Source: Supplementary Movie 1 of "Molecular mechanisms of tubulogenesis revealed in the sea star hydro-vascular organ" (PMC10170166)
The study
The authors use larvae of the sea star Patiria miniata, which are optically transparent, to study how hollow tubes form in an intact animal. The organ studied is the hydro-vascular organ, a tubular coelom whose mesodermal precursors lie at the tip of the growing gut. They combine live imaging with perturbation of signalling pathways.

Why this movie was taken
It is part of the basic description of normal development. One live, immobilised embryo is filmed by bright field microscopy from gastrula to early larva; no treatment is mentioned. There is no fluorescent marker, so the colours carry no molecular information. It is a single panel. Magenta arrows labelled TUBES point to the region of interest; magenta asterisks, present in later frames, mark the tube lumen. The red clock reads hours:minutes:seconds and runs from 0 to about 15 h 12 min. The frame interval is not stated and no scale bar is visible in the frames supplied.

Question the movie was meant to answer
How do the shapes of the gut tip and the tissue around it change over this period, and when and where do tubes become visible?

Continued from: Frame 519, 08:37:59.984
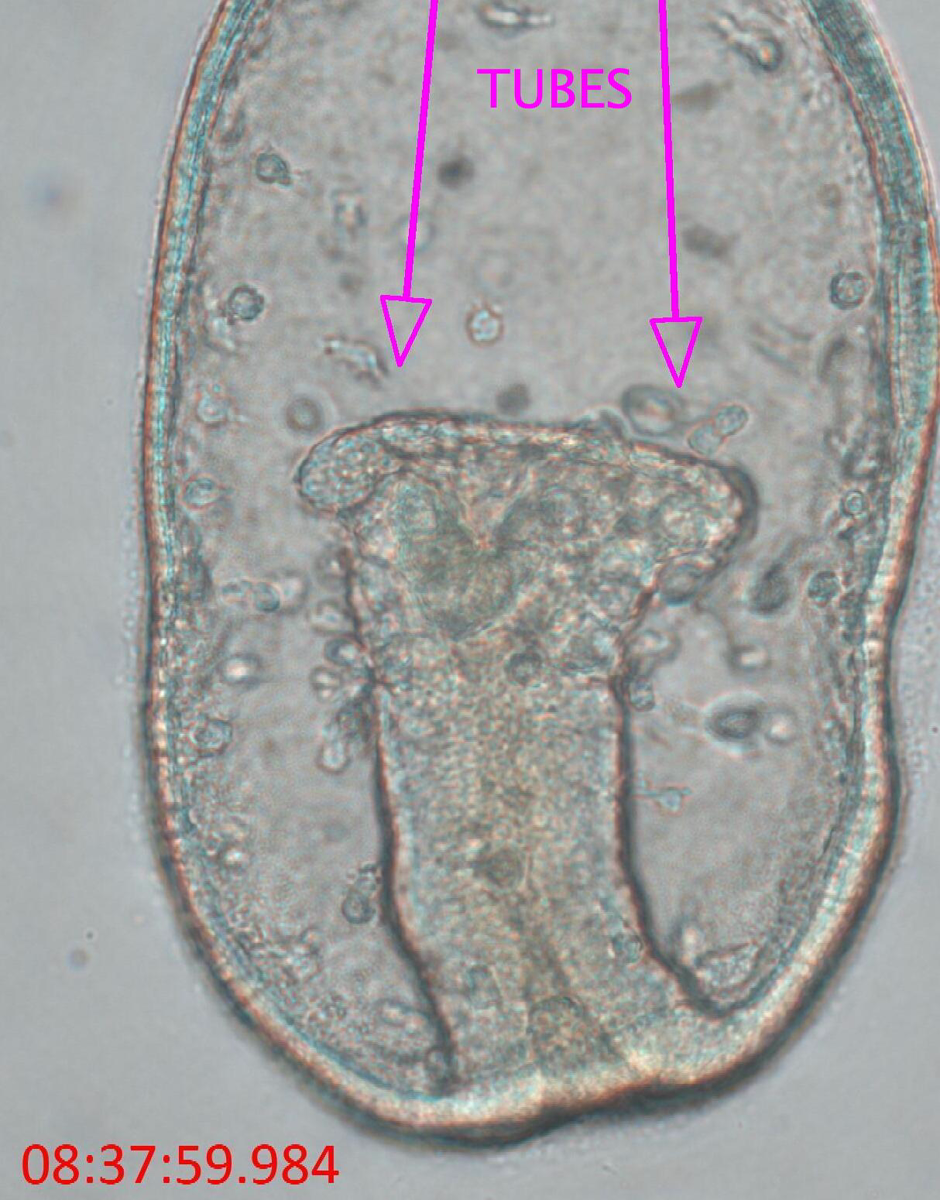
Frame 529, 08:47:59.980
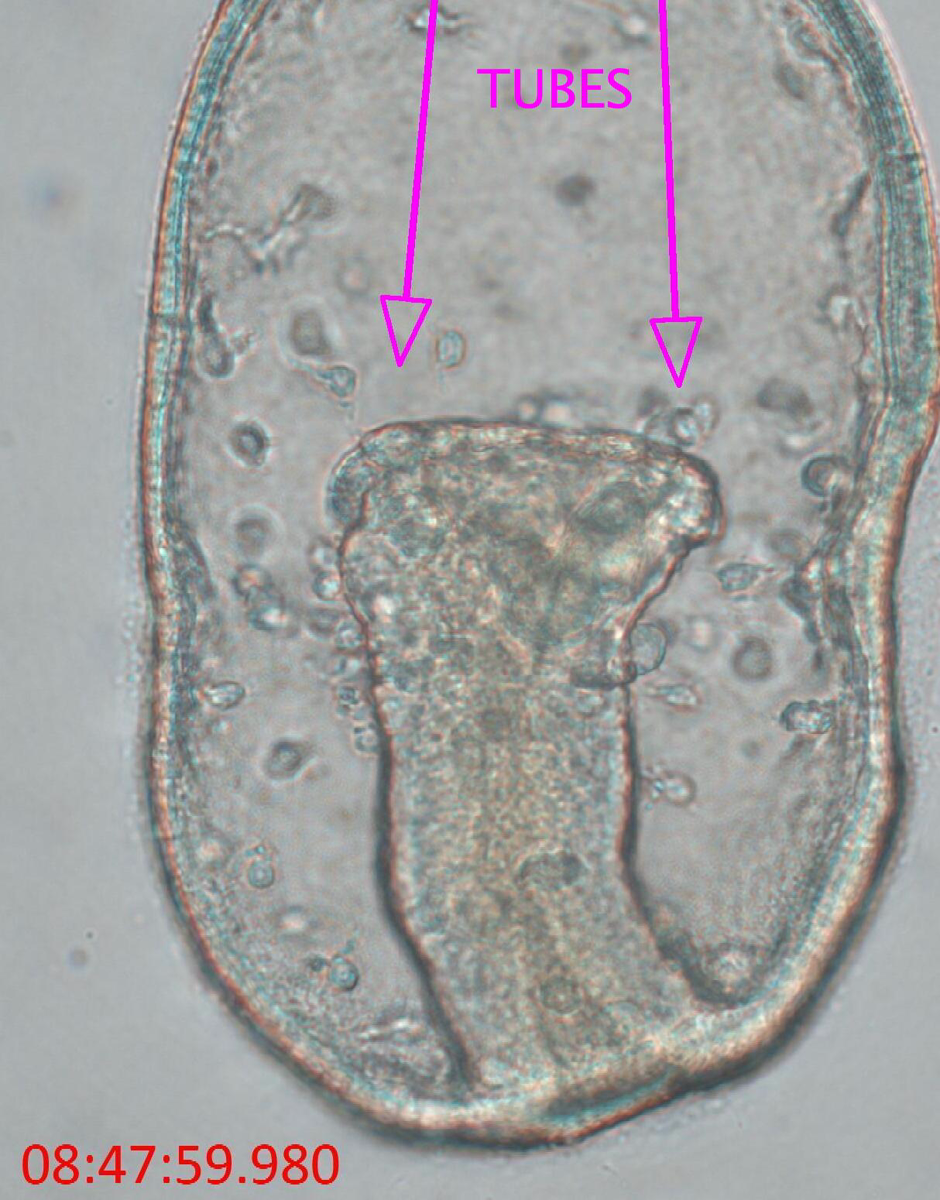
The mesodermal bulb has not retracted here. The embryo has rolled about its long axis once more, most likely driven by ectodermal cilia, which are not resolved, and has returned to the narrow view seen twice in the last hour. For the first eight minutes the two buds keep nearly the same span. Within the next two minutes the span drops by about 13%, the dark cavity region shifts toward the opposite lobe, and almost every mesenchyme cell appears in a new place, while stalk width hardly changes. A local contraction would not rearrange the whole blastocoel so quickly.

The roll suggests that the bulb is wider along one axis than another, as expected if its lobes project as a left–right pair from a rounder stalk. The gain in span between the wide views I reported earlier is smaller than this orientation effect, so it cannot establish outgrowth. In this narrow view the bulb is as wide as it was in the same view 50 minutes before, which argues against sideways growth.

Before the roll, a mesenchyme cell above the roof stretches into a spindle and shortens within minutes, showing continued motility. Individual cells cannot be followed across the jump.

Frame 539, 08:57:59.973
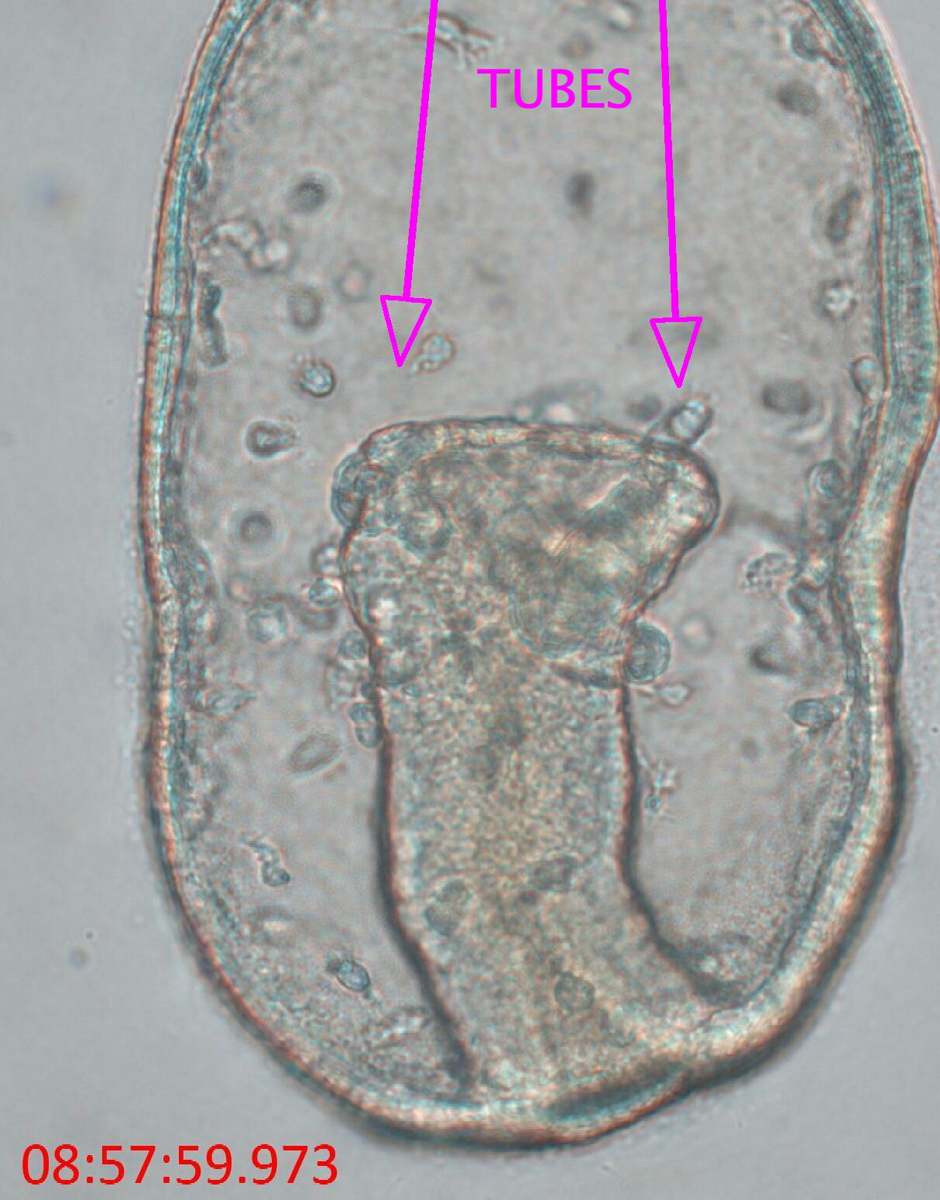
The mesodermal bulb holds its shape after the roll: its span stays within about 2%, so there is no measurable outgrowth. Its internal organisation is clearer from this angle. Within two minutes an oblique dark band appears, running into one lobe, above a rounded floor that meets the neck, and both persist as the band softens. This is probably the shared cavity reaching into the bud. A rounded floor seen from a second angle supports a real mesoderm–gut boundary, although the sudden appearance suggests a last small turn or focus shift rather than new lumen. The hooked underside of that lobe also smooths, mostly at the same step.

Mesenchyme cells work much faster than the epithelium. Beside the stalk, one stretches into a long spindle and retracts within about four minutes, and another near the ectoderm loses its taper and becomes ruffled. In contrast, a large round cell stays lodged at the neck throughout. It may be adhering there, but the notch does not deepen beside it, so it shows no sign of pulling.

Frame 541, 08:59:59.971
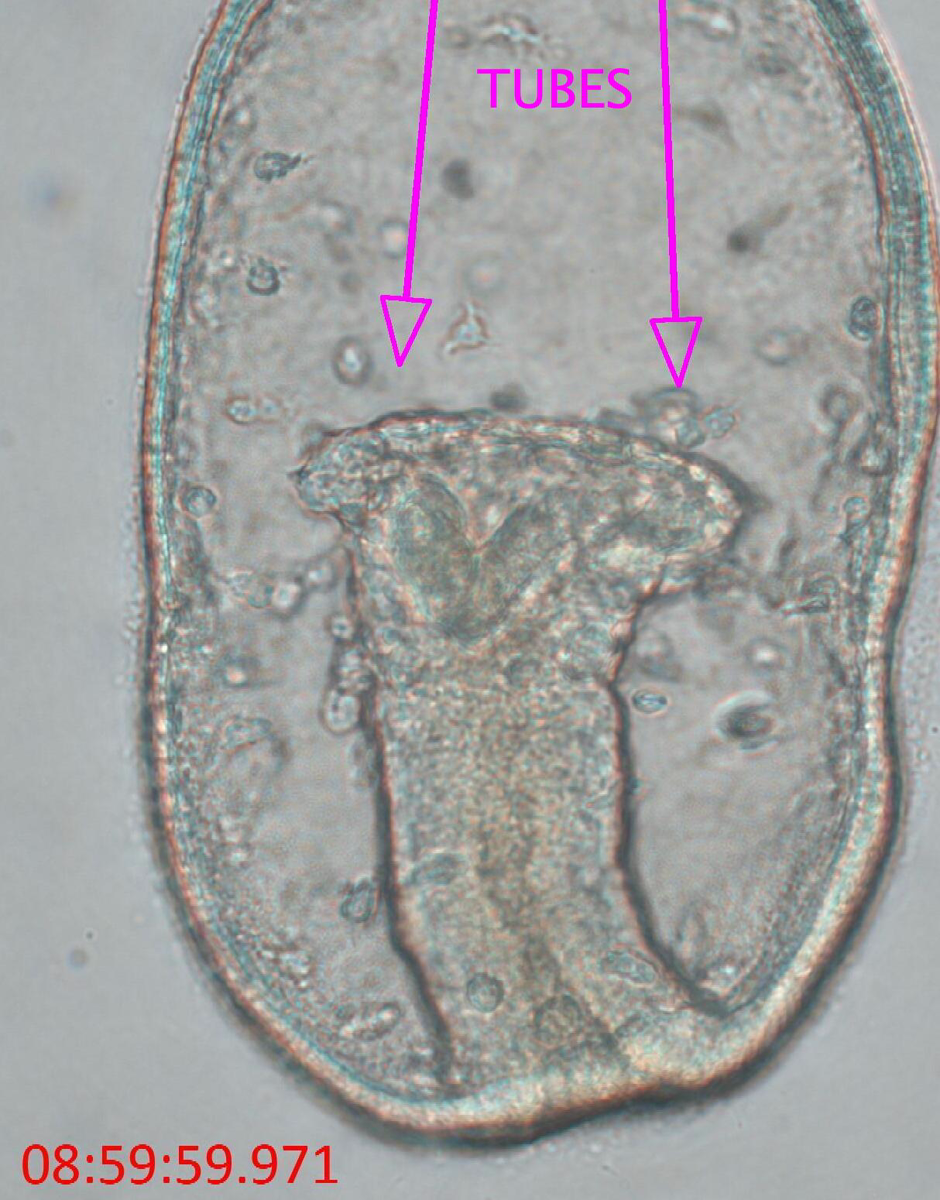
The two buds of the mesodermal bulb have come back into side view because the embryo has rolled again; they have not suddenly grown. Within two minutes the bulb's span rises by about 17%, close to its value before the first roll, while the stalk keeps its width and mesenchyme cells throughout the blastocoel appear in new places. This recovery supports the idea that the bulb is flattened, with its lobes paired across a rounder stalk.

This view shows the buds as real overhangs: one ends in a narrow, cell-rich point over a notch, and the other is a blunt, thick-walled projection with a shelf-like underside. Inside, two dark arms meet above the stalk, separated by a central cusp. They are probably branches of the shared cavity leading toward the buds, perhaps divided by a fold of the roof, but continuity into either tip is unclear.

The large cell at the neck cannot be followed through the roll, so its disappearance does not show detachment.

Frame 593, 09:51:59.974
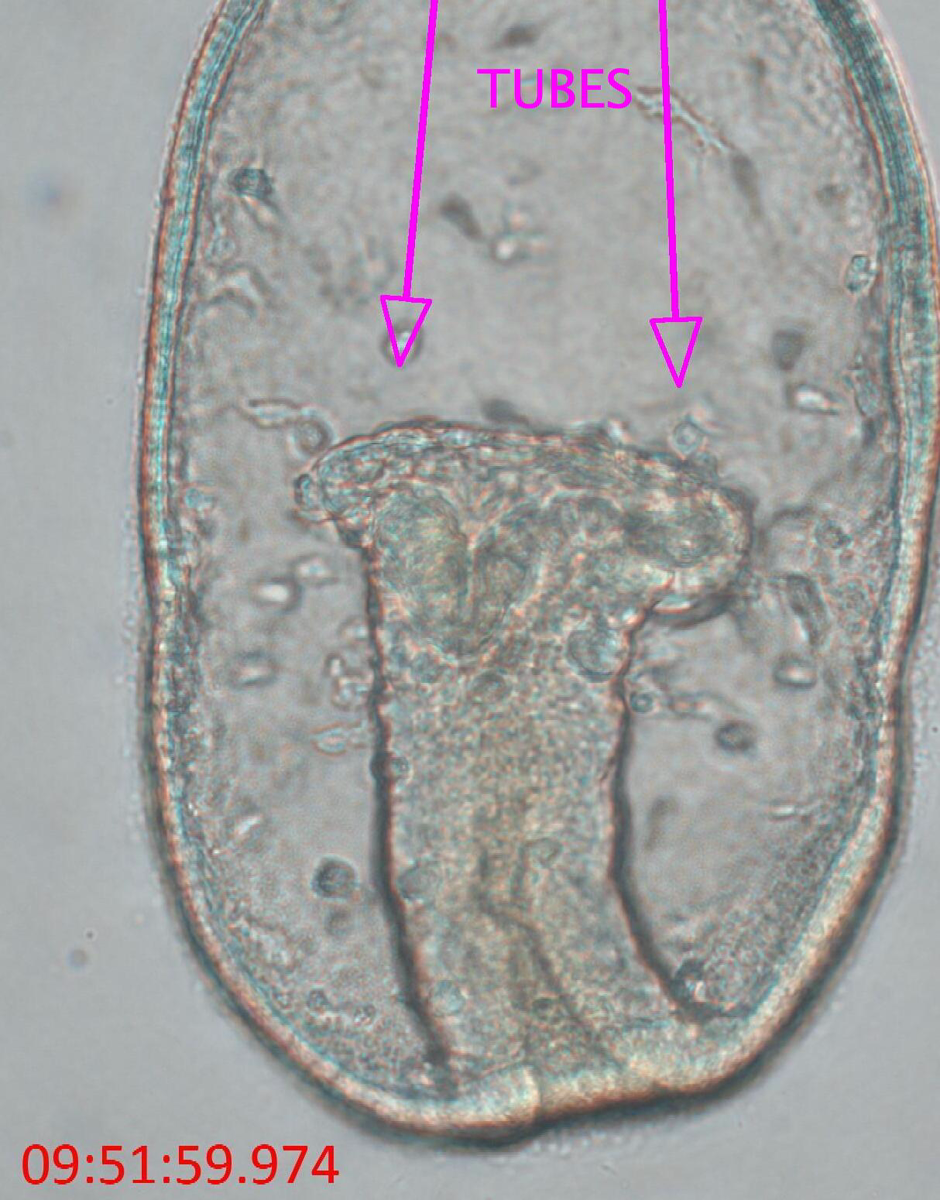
The larger bud of the mesodermal bulb is becoming a blunt, thick-walled pocket and is beginning to extend backward along the gut rather than sideways. The view is steady until about 9 h 50 min, so this is a fairer test than earlier intervals. Side-to-side span changes by only about 3%, but the bud's underside advances toward the blastopore end by about 4% of the bulb's width, nearly all of it before 9 h 26 min, and then holds. The bud's tip rounds by about 9 h 16 min, tapers again, then ends rounded. By the end, a darker area inside the bud is bordered by a paler wall, probably cavity reaching toward the tip as wall cells rearrange, though focus could also sharpen it. The central cusp looks deeper, which would fit a fold separating two cavity branches, but another small turn begins in the last two minutes.

Two round mesenchyme cells sit beside the bulging underside from about 9 h 26 min; by the end one is elongated farther out and the other is no longer distinct. The underside has already advanced by then, so they are unlikely to have started it. Near 9 h 44 min a strand-like cell spans from the ectoderm toward the bud tip, then the link is lost. The tip is briefly more pointed then, so local traction is possible, but similar tapering occurred earlier without a visible bridge.

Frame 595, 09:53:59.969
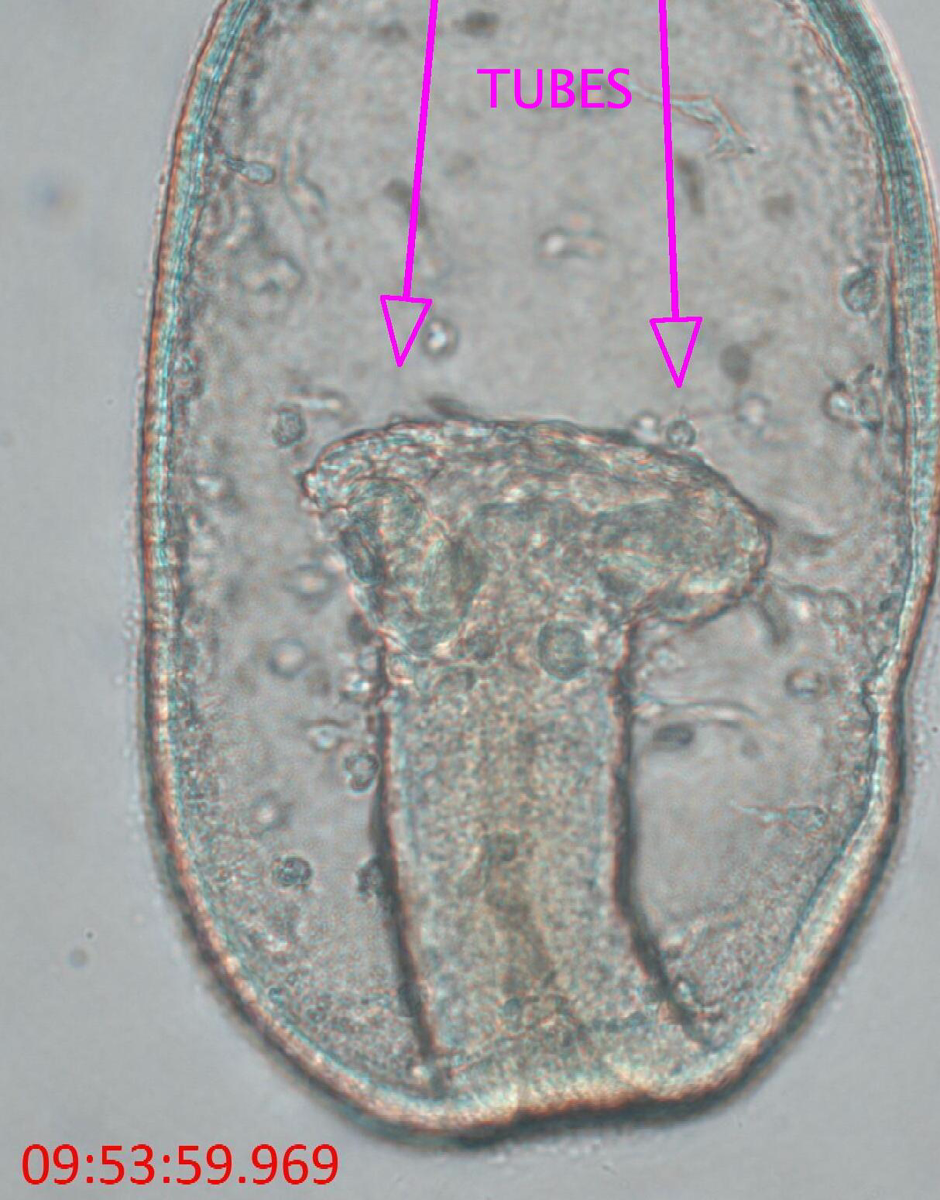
The embryo has probably made another, smaller roll, so most of the bulb's apparent reshaping in these two minutes is not tissue remodelling. Mesenchyme cells throughout the blastocoel appear in new places and the gut's internal shading changes, while the stalk keeps its width and bulb span rises by only about 3%, well within what a turn can produce. A round cell overlying the neck seems to shift toward the gut midline, as a cell on its near surface would, if it is the same one.

The new angle is informative. In the larger bud, a broad darker interior runs toward the tip, bordered by a paler wall at the end and underside. Seeing this from a second direction strengthens the case that cavity extends into the bud. The smaller bud's notch is now partly filled by a sloping, cell-lined flank.

The central cusp is no longer distinct, so the deepening I described may have reflected viewing angle rather than a growing fold.

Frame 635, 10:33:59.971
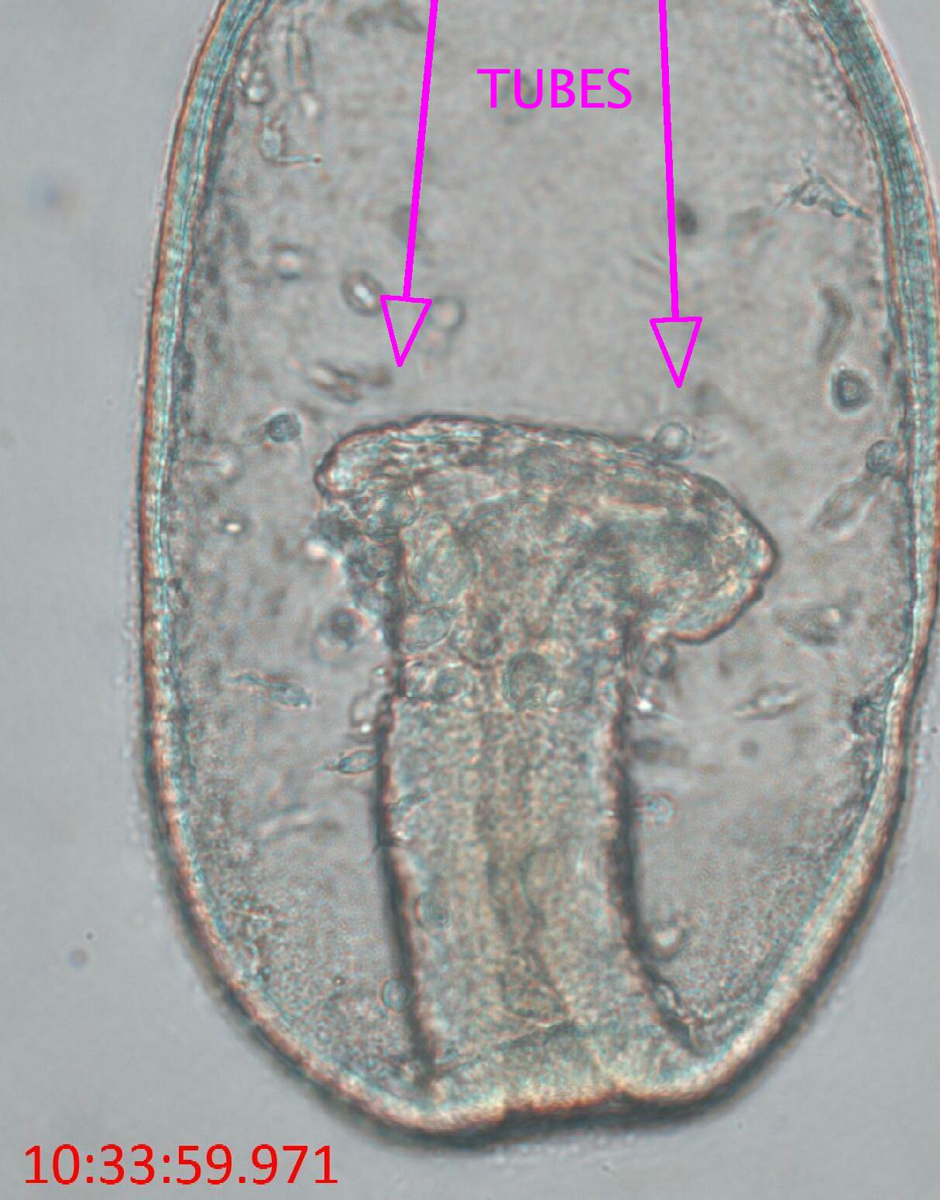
The larger bud of the mesodermal bulb is lengthening slowly along the gut while keeping its width. Span stays within about 2%, but in one steady view, from about 9 h 56 to 10 h 32 min, the bud's thick underside moves toward the blastopore end by about 4–5% of the bulb's width. Growth is therefore directed backward beside the gut rather than outward. The tip is rounded through this period and turns angular only in the last two minutes, when mesenchyme cells across the blastocoel shift together, so that corner comes from a new roll and not from the tissue bending.

The cavity seems to be shared more openly. A smooth dark arch becomes clear over the gut's upper end from about 10 h 20 min, before the roll. The more continuous dark interior running into the larger bud at the end appears with the roll and may only be better seen. The smaller bud's undercut also reopens as the neck edge shows higher up, with a few cells clustered outside it.

A round mesenchyme cell beside the stalk stretches into a spindle over about 20 minutes while staying near the stalk wall. Another stays over the larger bud's roof, briefly forming a point, perhaps weakly anchored.

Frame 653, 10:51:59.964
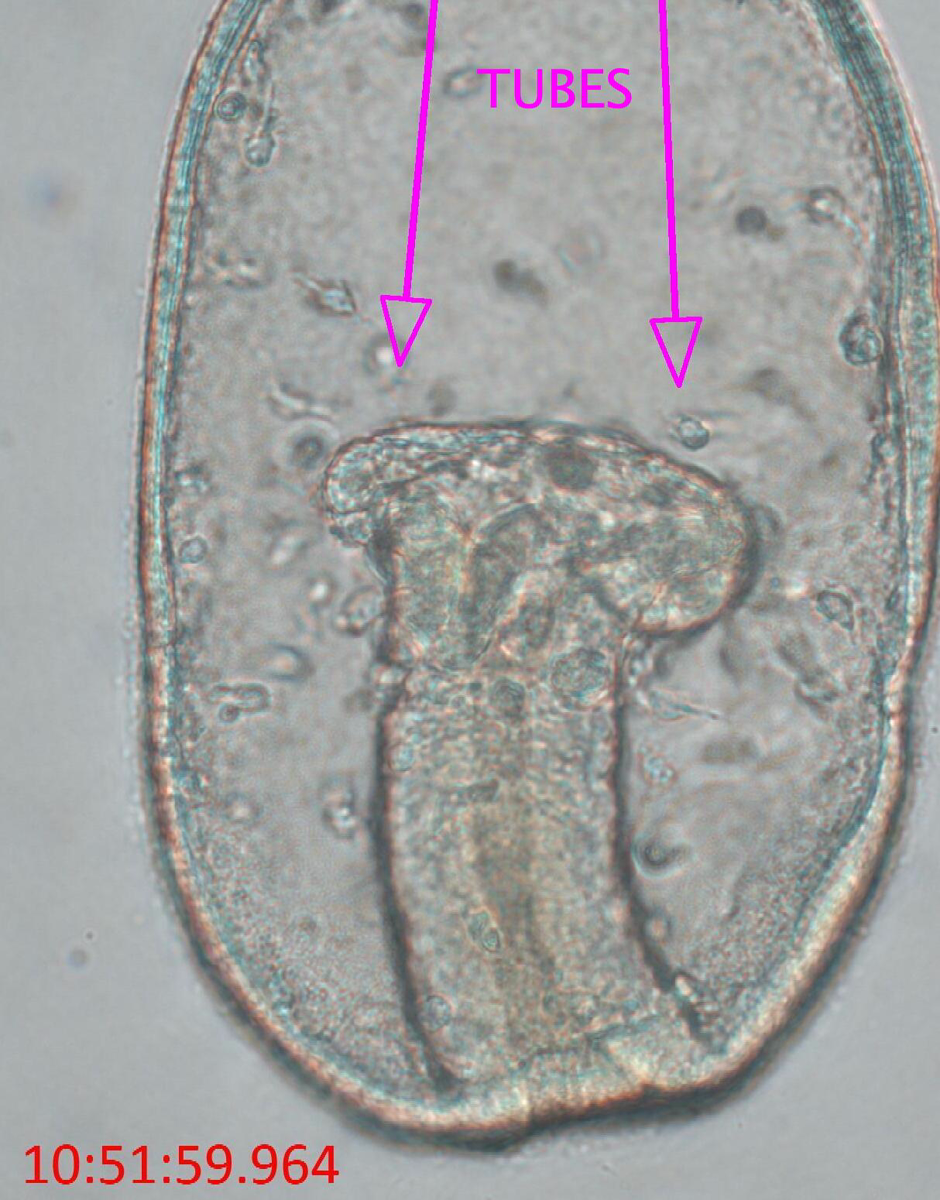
The embryo rolls twice, over in the first two minutes and back in the last four, so most of the mesodermal bulb's apparent remodelling is a change of view. At both turns mesenchyme cells across the blastocoel appear in new places; across the interval bulb span drops by about 7%, while stalk width is little changed. At the second turn two round cells overlying the neck both seem to shift toward the larger bud, as cells on the near surface would.

Between the rolls the bulb holds its size for about 10 minutes. The larger bud stays pointed throughout, then looks evenly rounded after the return, so that point belongs to this viewing angle. The same angle reveals a cell-lined flank under the smaller bud, carrying outward points, perhaps attached mesenchyme cells or filopodia. It is hidden again after the return, so it lies mostly on a side of the bulb that the other view does not show in outline.

The view after the return is close to the one seen from about 9 h to 10 h 30 min. It again shows a dark band rising from a rounded floor above the stalk and a darker interior in the larger bud. Their return supports a real branch of the cavity closed off by a mesoderm–gut boundary.

